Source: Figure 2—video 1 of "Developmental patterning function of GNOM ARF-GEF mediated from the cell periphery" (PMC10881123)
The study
GNOM (GN) activates ARF small GTPases, which act in membrane trafficking, and is needed for plant patterning. The authors use live imaging of GFP-tagged GN, its relative GNL1 and altered versions of GN to ask where in the cell GN acts.

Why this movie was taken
It shows GNfwr, the version of GN made by the fewerroots allele, with a single amino acid substitution in the HDS2 domain. GNfwr-GFP is expressed from the GN promoter in the gn null mutant background (gn s, SALK_103014), for comparison with normal GN-GFP. The view is the epidermis of a seedling root; the methods describe imaging the early elongation zone in root tips cut from 7-day-old seedlings. It is a single greyscale channel, where brighter means more GNfwr-GFP. TIRF microscopy detects fluorescence at the plasma membrane and in the cytoplasm directly beneath it. Frames are 1 s apart with 200 ms exposure; the printed clock (min:s) runs from 00:01 to 01:40. Scale bar 10 µm.

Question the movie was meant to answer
How is GNfwr-GFP distributed near the cell surface, and how does its signal behave over time?

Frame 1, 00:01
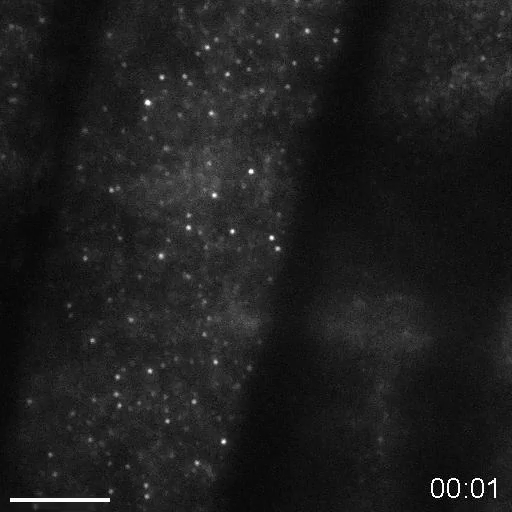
GNOM works at the membranes of root epidermal cells as a switch for trafficking. Its catalytic SEC7 domain loads ARF GTPases with GTP, and from other work active ARF anchors in the membrane and recruits coats and other effectors. ARF-GEFs are generally thought to cycle between cytosol and membrane, with the flanking domains, including HDS2, helping to determine where and how long they bind. The relative GNL1 acts at the Golgi, while GN has also been reported in structures at the cell surface. Here GNfwr-GFP, with one HDS2 residue changed, is the only GN these gn null cells have beyond any residual allele product, so the movie tests whether this version still reaches the cell periphery and how long it stays there.

At the start, GNfwr is gathered into discrete, near-diffraction-limited puncta scattered across the surface of one elongated epidermal cell, with no obvious enrichment at one end. A few puncta are much brighter than the rest, probably because they hold more GNfwr molecules or lie closer to the membrane. The diffuse haze between them is probably cytosolic protein or deeper compartments. Neighbouring cells show less because their curved surfaces leave the TIRF field. The mutation therefore does not abolish punctate localization, but whether it reduces it requires the GN-GFP comparison, and stability requires later frames.

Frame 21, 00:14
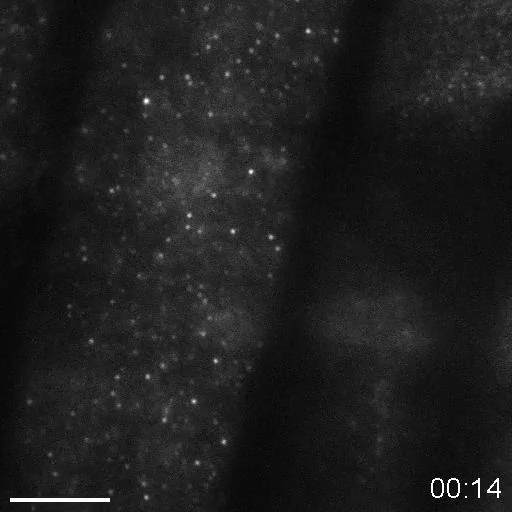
Most GNfwr structures stay anchored at the cell surface over these 13 s. About three quarters of the puncta detected at the start can be followed in place to 00:14, and even the brightest shifts by only 0.1–0.2 µm. Free Golgi or endosomal bodies in plant cells commonly travel micrometres in this time along actin, so these puncta are probably tethered to the plasma membrane or cortex. The diffuse signal between them redistributes from second to second, consistent with cytoplasm and deeper compartments moving past a fixed set of sites.

Most puncta also dim together, by about a quarter, while the haze keeps almost the same brightness. Bleaching of GNfwr that is held at the membrane, beside a cytosolic pool that refreshes, would do this, as would a slow loss of focus; synchronous release is less likely. On top of that trend single sites differ. One mid-cell punctum brightens by 00:03 and then fades, and one of a close pair gains as its partner dims. Bleaching alone would not make sites brighten, so GNfwr may be binding and leaving, or the structures may be moving slightly in depth. The HDS2 change thus still permits attachment lasting at least 13 s at many sites, though individual molecules could be exchanging within them.

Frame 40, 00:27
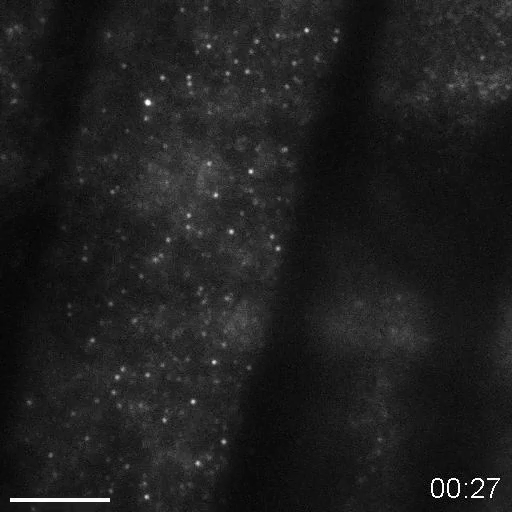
GNfwr stays on a stable set of tethered sites, and the whole surface comes back into sharper view part-way through. Most of the bright puncta seen at 00:14 are still within a few hundred nanometres of their places, and the brightest has now lasted 26 s, so attachment at these sites outlives the cytoplasmic movement beneath them. At 00:21 more than four fifths of the followed puncta brighten within one second, and spots in the neighbouring cells sharpen at the same moment. Separate cells would not recruit GNfwr in step, so this is almost certainly a focus recovery, and part of the dimming before it was loss of focus.

Local changes remain. Near one side wall a site at background level gains signal from about 00:19, before the shared rise, and is a clear punctum from 00:24 to 00:27. That fits GNfwr being recruited to a membrane site, though a structure settling into the TIRF field would look the same. An established mid-cell punctum nearly doubles at 00:21, more than its neighbours do, then falls back by 00:25. Elsewhere, a punctum toward one end fades almost to background. Another mid-cell site brightens as an irregular cluster at about 00:24–00:25 and separates into two weaker spots, probably small compartments jostling just below the membrane. The HDS2 change therefore leaves lasting attachment and apparent new arrivals possible.

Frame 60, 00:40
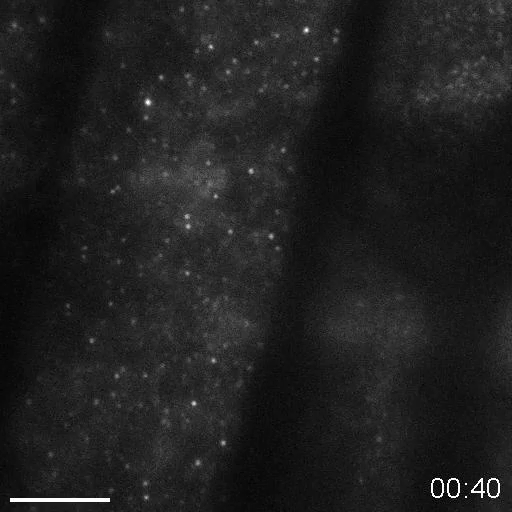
GNfwr remains on its long-lived sites while signal at weaker ones drifts down. The brightest punctum and its faint companion have now held position for 39 s, as have several sites along the cell. Automated tracking in Arabidopsis root cells gives mean surface lifetimes of about 10–20 s for clathrin, AP-2 and dynamin-related proteins [PMC5401915], and about 45 s is quoted for full clathrin-mediated events [PMC8691179]. The persistent GNfwr sites thus outlast an average endocytic structure but do not yet exclude one.

The median site loses about a fifth of its signal in this interval, so fewer faint puncta stand out. Bleaching and another slow loss of focus could both contribute, since the shared dimming resembles the one before 00:21. Some sites run against it. In a mid-cell pair about 1 µm apart, the second member brightens by about 00:33 and stays bright, while two nearby puncta dim progressively. At a previously dim site, a diffuse patch appears at 00:33 and a compact punctum is present by 00:40, perhaps a compartment nearing the membrane or GNfwr being recruited. An irregular cluster fades within a few seconds. Neither bleaching nor a common focus change explains the gains, so exchange or depth movement of individual structures must also be acting.

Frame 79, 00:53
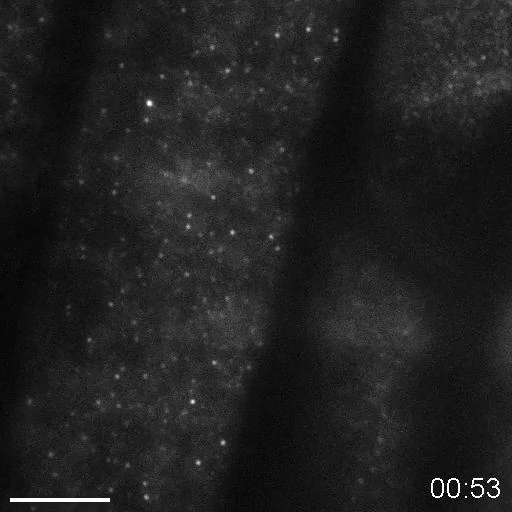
GNfwr still occupies its long-lived sites. The brightest punctum and its faint companion have now lasted 52 s, and the mid-cell pair and several puncta farther along the cell also persist. An attachment this long makes a single short-lived vesicle passing beneath the membrane unlikely, though a slow endocytic site remains possible.

The largest change is shared. Puncta grow fainter until 00:44, then at 00:45 more than nine tenths of the followed sites brighten within one second, the median by about a quarter, and many faint puncta become clear again. Spots in neighbouring cells sharpen at the same moment while the haze hardly changes. That is a focus recovery, not a burst of recruitment, and it shows that much of the preceding dimming was neither bleaching nor release.

Two sites rise independently of it. One mid-cell site begins gaining GNfwr before 00:44, is strongest around 00:46–00:49 and remains visible at 00:53. Near one end of the imaged region, a faint site roughly doubles between 00:40 and 00:51, while several neighbours dim. These fit local binding and release, or small depth movements of single structures. A spot within the cytoplasmic haze is clear at 00:45–00:46 but gone a second later, probably a mobile compartment passing close to the membrane.

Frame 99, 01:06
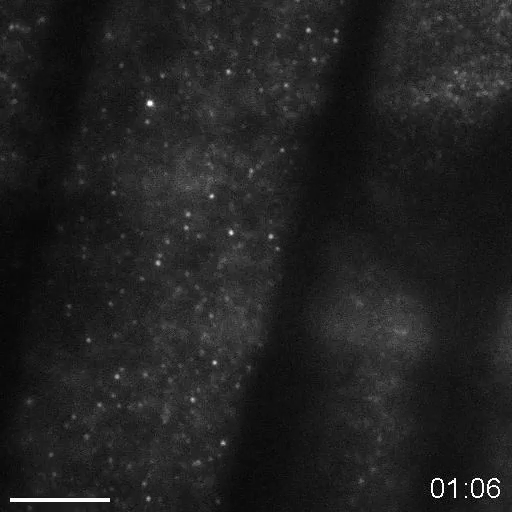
GNfwr remains tethered at its long-lived sites, and one weaker site gains protein strongly. The brightest punctum has now lasted 65 s with almost no displacement, and the mid-cell pair and several others also persist. Long-term anchoring is thus still possible with the altered HDS2 domain.

Most puncta fade together until 01:03 and brighten together at 01:04, in the neighbouring cells too, so another focus recovery sets the general level. The established mid-cell puncta that seem to strengthen then mostly follow this shared rise. One site does more. It flickers weakly until 01:02, starts brightening at 01:03, before the common step, and is about two and a half times stronger by 01:04–01:06. Local recruitment of GNfwr would explain it, although a compartment moving closer to the membrane cannot be excluded. Meanwhile, a bright punctum toward one end of the cell fades over about 10 s from 00:53 and stays dim after the focus recovers, so its GNfwr has probably left the site or moved out of the TIRF field.

Another long-lived punctum becomes irregular and dimmer by 01:04–01:06, with faint signal extending from it in a line toward a neighbouring spot. Small compartments strung along a cytoskeletal track could produce this, but no directed transport is evident and neither partner is labelled.

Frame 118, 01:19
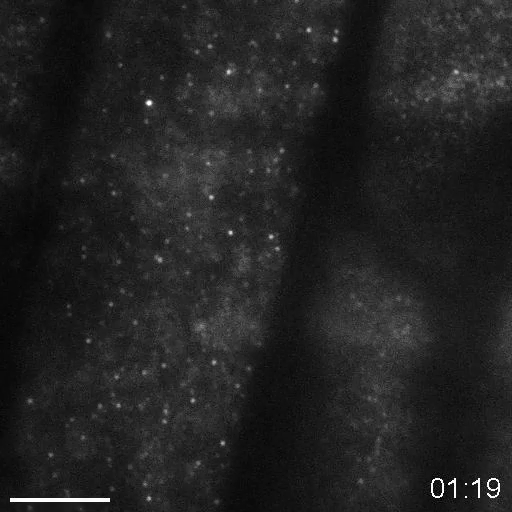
GNfwr keeps its longest-lived anchor while other sites lose or gain protein around it. The brightest punctum has now held position for 78 s. Most other puncta in this cell dim together until about 01:14 and recover together at 01:15–01:16, again with the neighbouring cells, so shared focus accounts for part of every dip in this interval. A second bright mid-cell punctum stays in place, falls by about a third around 01:09–01:10, is only partly back by 01:13 and is brighter than before at 01:15–01:16. Its swing exceeds the shared one, so exchange of GNfwr or a small depth shift of its own may add to it.

Losses that outlast the recovery are better evidence for a local change. The mid-cell pair that had persisted since early in the movie fades by 01:13 and stays weak at 01:19. A bright punctum farther along the cell also weakens and only partly recovers. Another site splits into a close doublet by 01:10, is faint at 01:15 and then partly returns, which suggests a loosely held cluster of small compartments.

The line of faint signal seen at 01:06 has resolved into separate puncta, most staying near their places. That weakens the idea of compartments strung along a track and favours neighbouring sites that happened to align.

The neighbouring cells on one side have brightened steadily since the start while this cell's haze has not, probably because tissue there is settling toward the coverslip.

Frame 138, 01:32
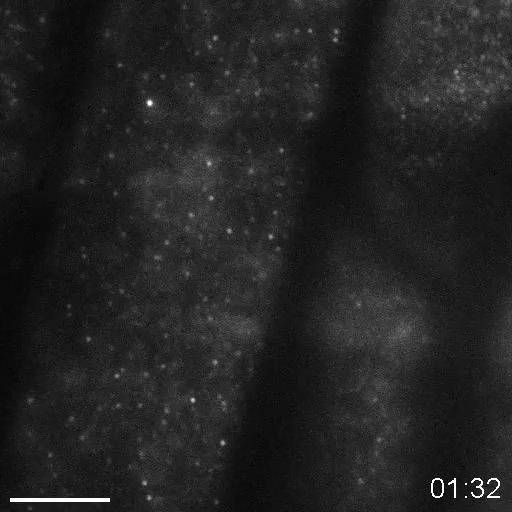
GNfwr continues to be lost from some sites and to build up at others, while its strongest anchor stays fixed. The brightest punctum has now held position for 91 s, so at least one GNfwr structure stays attached far longer than the cytoplasm beneath it takes to rearrange. It is still saturated in the display, so a modest loss of protein there would not show.

Most sites dim together until 01:28, rebound briefly at 01:29 along with spots in the neighbouring cells, and fade again, leaving the median about 15% lower than at 01:19. Focus therefore still sets the background trend. Against it, a weak mid-cell site strengthens at about 01:25 and remains bright at 01:32, while an established punctum only about 3 µm away dims slightly. A change shared by the whole cell cannot raise one and lower the other, so GNfwr recruitment and release, or depth movement of individual compartments, is also at work.

Toward one end of the cell, a bright punctum falls to a faint spot by about 01:23, then recovers only briefly. Because weak signal remains there, the site probably loses protein, or sinks slightly, rather than being carried sideways. The second bright mid-cell punctum peaks near 01:21–01:22 and then fades to about half, but shifts only about 0.2 µm, again separating a stable position from variable signal.

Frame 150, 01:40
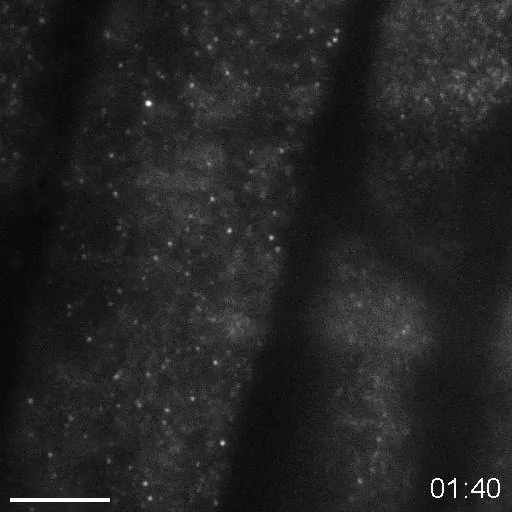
GNfwr ends the movie still bound at its most durable sites, and its strongest anchor has now held position for 99 s, nearly the whole recording. Several mid-cell puncta and one near the cell's side wall also stay in place over these last 8 s, while the cytoplasmic haze keeps shifting around them. About a quarter of the puncta detected at 00:01 can be followed without a break to 01:40, most of them dimmer than at the start.

Most sites brighten together at about 01:37, once more as a focus recovery, so sites that lose signal now stand out. A bright punctum farther along the cell weakens to about half across that recovery, and one mid-cell punctum is clear until 01:39 and faint at 01:40; neither visibly moves away. Near the side wall, one punctum almost disappears at 01:33 but is bright again by 01:35. So brief a dip probably reflects a small depth movement rather than complete release and rebinding, so some of the shorter fluctuations noted earlier may have the same cause.

GNfwr thus retains punctate cell-surface localization, with both persistent and changing sites. Whether the HDS2 substitution alters their number or lifetime must be judged against normal GN-GFP; the identity of the structures needs a second marker.

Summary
GNOM loads ARF GTPases with GTP at membranes and so sets where trafficking machinery can assemble. Here the cells depend on GNfwr, altered at one HDS2 residue. From 00:01 it sits in discrete puncta across the surface of an elongated root epidermal cell, over a diffuse, shifting haze that is probably cytosolic protein and deeper compartments. The strongest site holds its position from 00:01 to 01:40, and about a quarter of the puncta present at the start can be followed in place to the end. These structures are probably tethered at the plasma membrane or cortex.

Most puncta dim gradually, from about 37 bright ones at first to about 13 over the last 10 s, while the cell's haze stays constant. The decline is broken by sudden shared recoveries at 00:21, 00:45, 01:04, 01:16, 01:29 and about 01:37. Several of these clearly sharpen spots in the neighbouring cells too, so they are focus recoveries, not bursts of recruitment. Bleaching probably adds the part that never recovers. Some changes are local: a punctum appears near the side wall from 00:19, a mid-cell site strengthens sharply at 01:03–01:05 and another at 01:25, while a pair present from the start fades by 01:13 and does not recover. These fit GNfwr binding and leaving, or small depth movements.

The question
Distribution is clear: GNfwr-GFP forms scattered puncta near the cell surface plus a diffuse pool, at 00:01 and still at 01:40. Behaviour is clear in outline: most bright puncta are static, persisting in place for tens of seconds, and a smaller number appear or fade. The movie does not separate protein exchange from depth movement of single structures, and it does not identify them.

The paper's GN-GFP root movie offers a comparison of one recording each. Normal GN forms denser puncta that rearrange faster: the surface pattern correlates with itself 13 s later at about 0.3, against 0.65 for GNfwr, and about 0.6 against 0.8 after 1 s. This suggests that GNfwr sites are fewer and more persistent. Different focus, signal strength and crowding limit the comparison, and lifetimes from several roots would be needed.

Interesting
1. Bright GNfwr puncta decline over 100 s, but the number of bright GN-GFP puncta is about the same at the end as at the start. Normal GN may be replaced at the surface faster than it bleaches, while GNfwr molecules stay bound and bleach. This is a guess, since laser power and focus may differ between recordings. Single-punctum FRAP in both lines would test it.

2. Several persistent puncta lie in pairs about 1 µm apart, such as two near the side wall. They need no shared scaffold: 19 of 79 lasting sites have a neighbour within 1.4 µm, where about 26 would be expected from random placement. Chance explains the pairs, and the sites show no clustering at this scale.

3. The neighbouring cells on one side brighten steadily through the movie, while the haze of the main cell does not change. Their spots also look denser and dimmer. Tissue on that side probably settles toward the coverslip, bringing more cytoplasm into the TIRF field; a change in illumination across the field is also possible. Varying the illumination angle, with Golgi and plasma membrane markers, would separate a depth effect from a real difference between cells.

